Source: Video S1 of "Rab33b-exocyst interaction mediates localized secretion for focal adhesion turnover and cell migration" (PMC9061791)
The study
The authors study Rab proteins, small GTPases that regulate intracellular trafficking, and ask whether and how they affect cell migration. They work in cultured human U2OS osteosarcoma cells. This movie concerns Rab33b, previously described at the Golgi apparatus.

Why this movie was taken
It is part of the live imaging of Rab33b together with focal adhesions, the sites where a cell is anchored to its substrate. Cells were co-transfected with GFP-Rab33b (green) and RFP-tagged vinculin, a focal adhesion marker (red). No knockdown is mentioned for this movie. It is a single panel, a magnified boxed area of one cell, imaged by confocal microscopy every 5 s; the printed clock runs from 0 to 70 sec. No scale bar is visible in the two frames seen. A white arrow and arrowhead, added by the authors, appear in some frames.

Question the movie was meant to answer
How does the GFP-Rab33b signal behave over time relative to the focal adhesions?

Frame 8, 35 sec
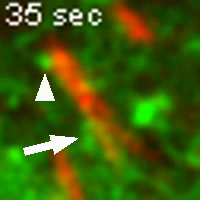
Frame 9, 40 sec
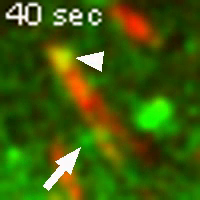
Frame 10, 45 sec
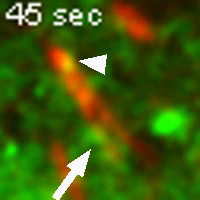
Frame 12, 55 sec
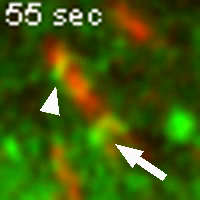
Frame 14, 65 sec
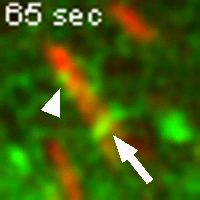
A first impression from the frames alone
Rab33b membrane engages the two ends of one adhesion with different dwell behaviour. Seen: the unsplit end has strong vinculin but little Rab33b until 35 s. It then gains bright overlap at 40 s and at 60 s, and most of each overlap is gone 5 s later. At the split end, Rab33b lies beside the plaque from 20 s and stays on it from 50 to 70 s while changing shape. Established: microtubules can be captured near adhesions, and secretion can be concentrated beside some of them. Inference: the unsplit end may be a brief unloading or probing site, while the fork retains a carrier. Overlap in one confocal plane does not show docking or fusion.

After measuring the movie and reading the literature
Rab33b spots visit both ends of one adhesion
Membrane carrying the trafficking protein Rab33b reaches both ends of one cell-anchoring site within about a minute, flickering at the smooth end and building up at the forked end, but the stays are no longer than at nearby places and cannot be called different in length.

The test that the claim most needs came out against it. If the two ends hold Rab33b carriers for characteristic times, the stays should differ from those at displaced positions. They do not: between 11% and 39% of displaced masks held a bright spot at least as long as either end. Tests of docking, fusion or microtubule capture cannot be run on this movie.

Cells ship membrane towards the sites where they grip their substrate, and this paper proposes Rab33b as one guide for that traffic. In the one adhesion shown, arrivals at both ends are real. The vinculin-rich tip is at first unusually poor in Rab33b, dimmer than all 601 off-adhesion discs; its green rises from 35-51 to 138 at 40 s and 128 at 60 s. The fork brightens more gradually. Background level, drift and crosstalk do not explain this.

The tip does not empty. After the 40 s maximum 30-41% of the excess is lost, and after the 60 s maximum 47-77%, depending on disc size. A peak stays on or beside the unsplit half in 8 of 8 frames from 35 s, moving along it, and the authors' arrowhead follows it. Which end holds its spot longer depends on the threshold: the unsplit half at 160 (8 frames against 6), the fork at 180 (5 against 2). Both stays are cut off by the end of the movie. What does differ is the time course, flicker at the tip and build-up at the fork, seen once at each end.

The object at the smooth end may be a faint ring about 0.6 um across with a bright rim point. Ring contrast exceeds the earlier frames in 5 of 7 frames from 40 s, and the published panel at 55 s shows it. This is near the resolution limit.

None of the 3 other movies shows the claimed contrast; only Video S2 has usable timing, and its small adhesion shows changing spots without a fixed transient and persistent end.

The source paper already presents these contacts: Fig 4G marks both ends of this adhesion, and the legend states two examples of contact. Secretion beside adhesions is known for RAB6 carriers, and new alpha5 integrin was found equally along existing elongated adhesions in U2OS cells.

Seen: arrivals, flicker and build-up on one adhesion. Untested: every cause. The safest reading is ordinary, mobile Rab33b contact without a demonstrated difference in dwell (about 75%).

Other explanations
1. End-specific function (tip unloads or probes, fork retains). For: flicker versus build-up; threshold-180 runs of 2 versus 5. Against: run lengths fall within the displaced-mask range, tip never clears and brightens again at 60 s, 1 event series per end, no fusion reporter. About 8%.
2. Two successive carriers at the tip. For: two maxima. Against: a peak in every intervening frame. About 25%; compatible with the main reading.
3. A ring-like membrane about 0.6 um across beside and over the unsplit half, the spot being a bright point on its rim. For: worst-sector ring contrast at most 8.7 in frames 1-8, then above that in 5 of 7 frames from 40 s (14.7, 17.4, 6.9, 20.1, 21.2, 22.5, 7.8); visible in Fig 4G at 55 s. Against: near resolution limit, ring centre was searched for, reticular background. About 30% as the true form; compatible with the main reading.
4. Movement in and out of one confocal plane. Untested; a whole-field focus change is unlikely because background stays steady.
5. Chance overlap in a crowded cytoplasm. The rises are uncommon (0.5% and 2.3% of discs), but the run lengths are ordinary and the authors chose this region because it showed contact, so targeting is not tested here.
Rivals 2-5 can overlap, so the figures do not sum to one.

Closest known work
PMC9061791 (source, opened) is nearest: same movie, same contacts at both ends. Left as new: only an unproved difference in time course (flicker versus build-up) on one adhesion.
PMC6605799 (opened, passages): secretion hotspots beside adhesions, not at all adhesions; RAB6, no end comparison in passages read.
PMC6070338 (opened, passages): Rab6 vesicles arriving at adhesions counted over two minutes; no end comparison in passages read.
PMC12671483 (opened, passages): U2OS, new alpha5 integrin appears first at the distal part of new adhesions but equally along existing elongated ones; cargo, not a Rab carrier, no carrier dwell in passages read.
PMC5603536 (opened, passages): pHluorin beta1 integrin shows vesicle delivery to adhesions; no Rab33b in passages read.
PMC4995097 (abstract in search only): KANK1-talin recruits cortical microtubule complexes to adhesions.

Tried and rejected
Came out against the claim: displaced-mask dwell test. Came out against my own reading: the 180-threshold run is longer at the fork (5 versus 2), the loss after 60 s exceeds half for discs up to 12 px, and the fork does not show the tip's falls; these are kept in the report.
First axis was offset and included arrows, replaced; a check failed on missing values. Disc percentiles are descriptive since the authors chose the region. TIRF movie: green higher in adhesion masks than shifted ones (62-75 versus 41-45), not used because crosstalk or membrane footprint was not excluded. Ring contrast compared with earlier frames under the same search. Fork values at 50 s, when the peak lies at 48 px, may include a neighbouring spot.
Could not be run: fusion reporter, axial imaging, microtubule marker, faster sampling, more adhesions.

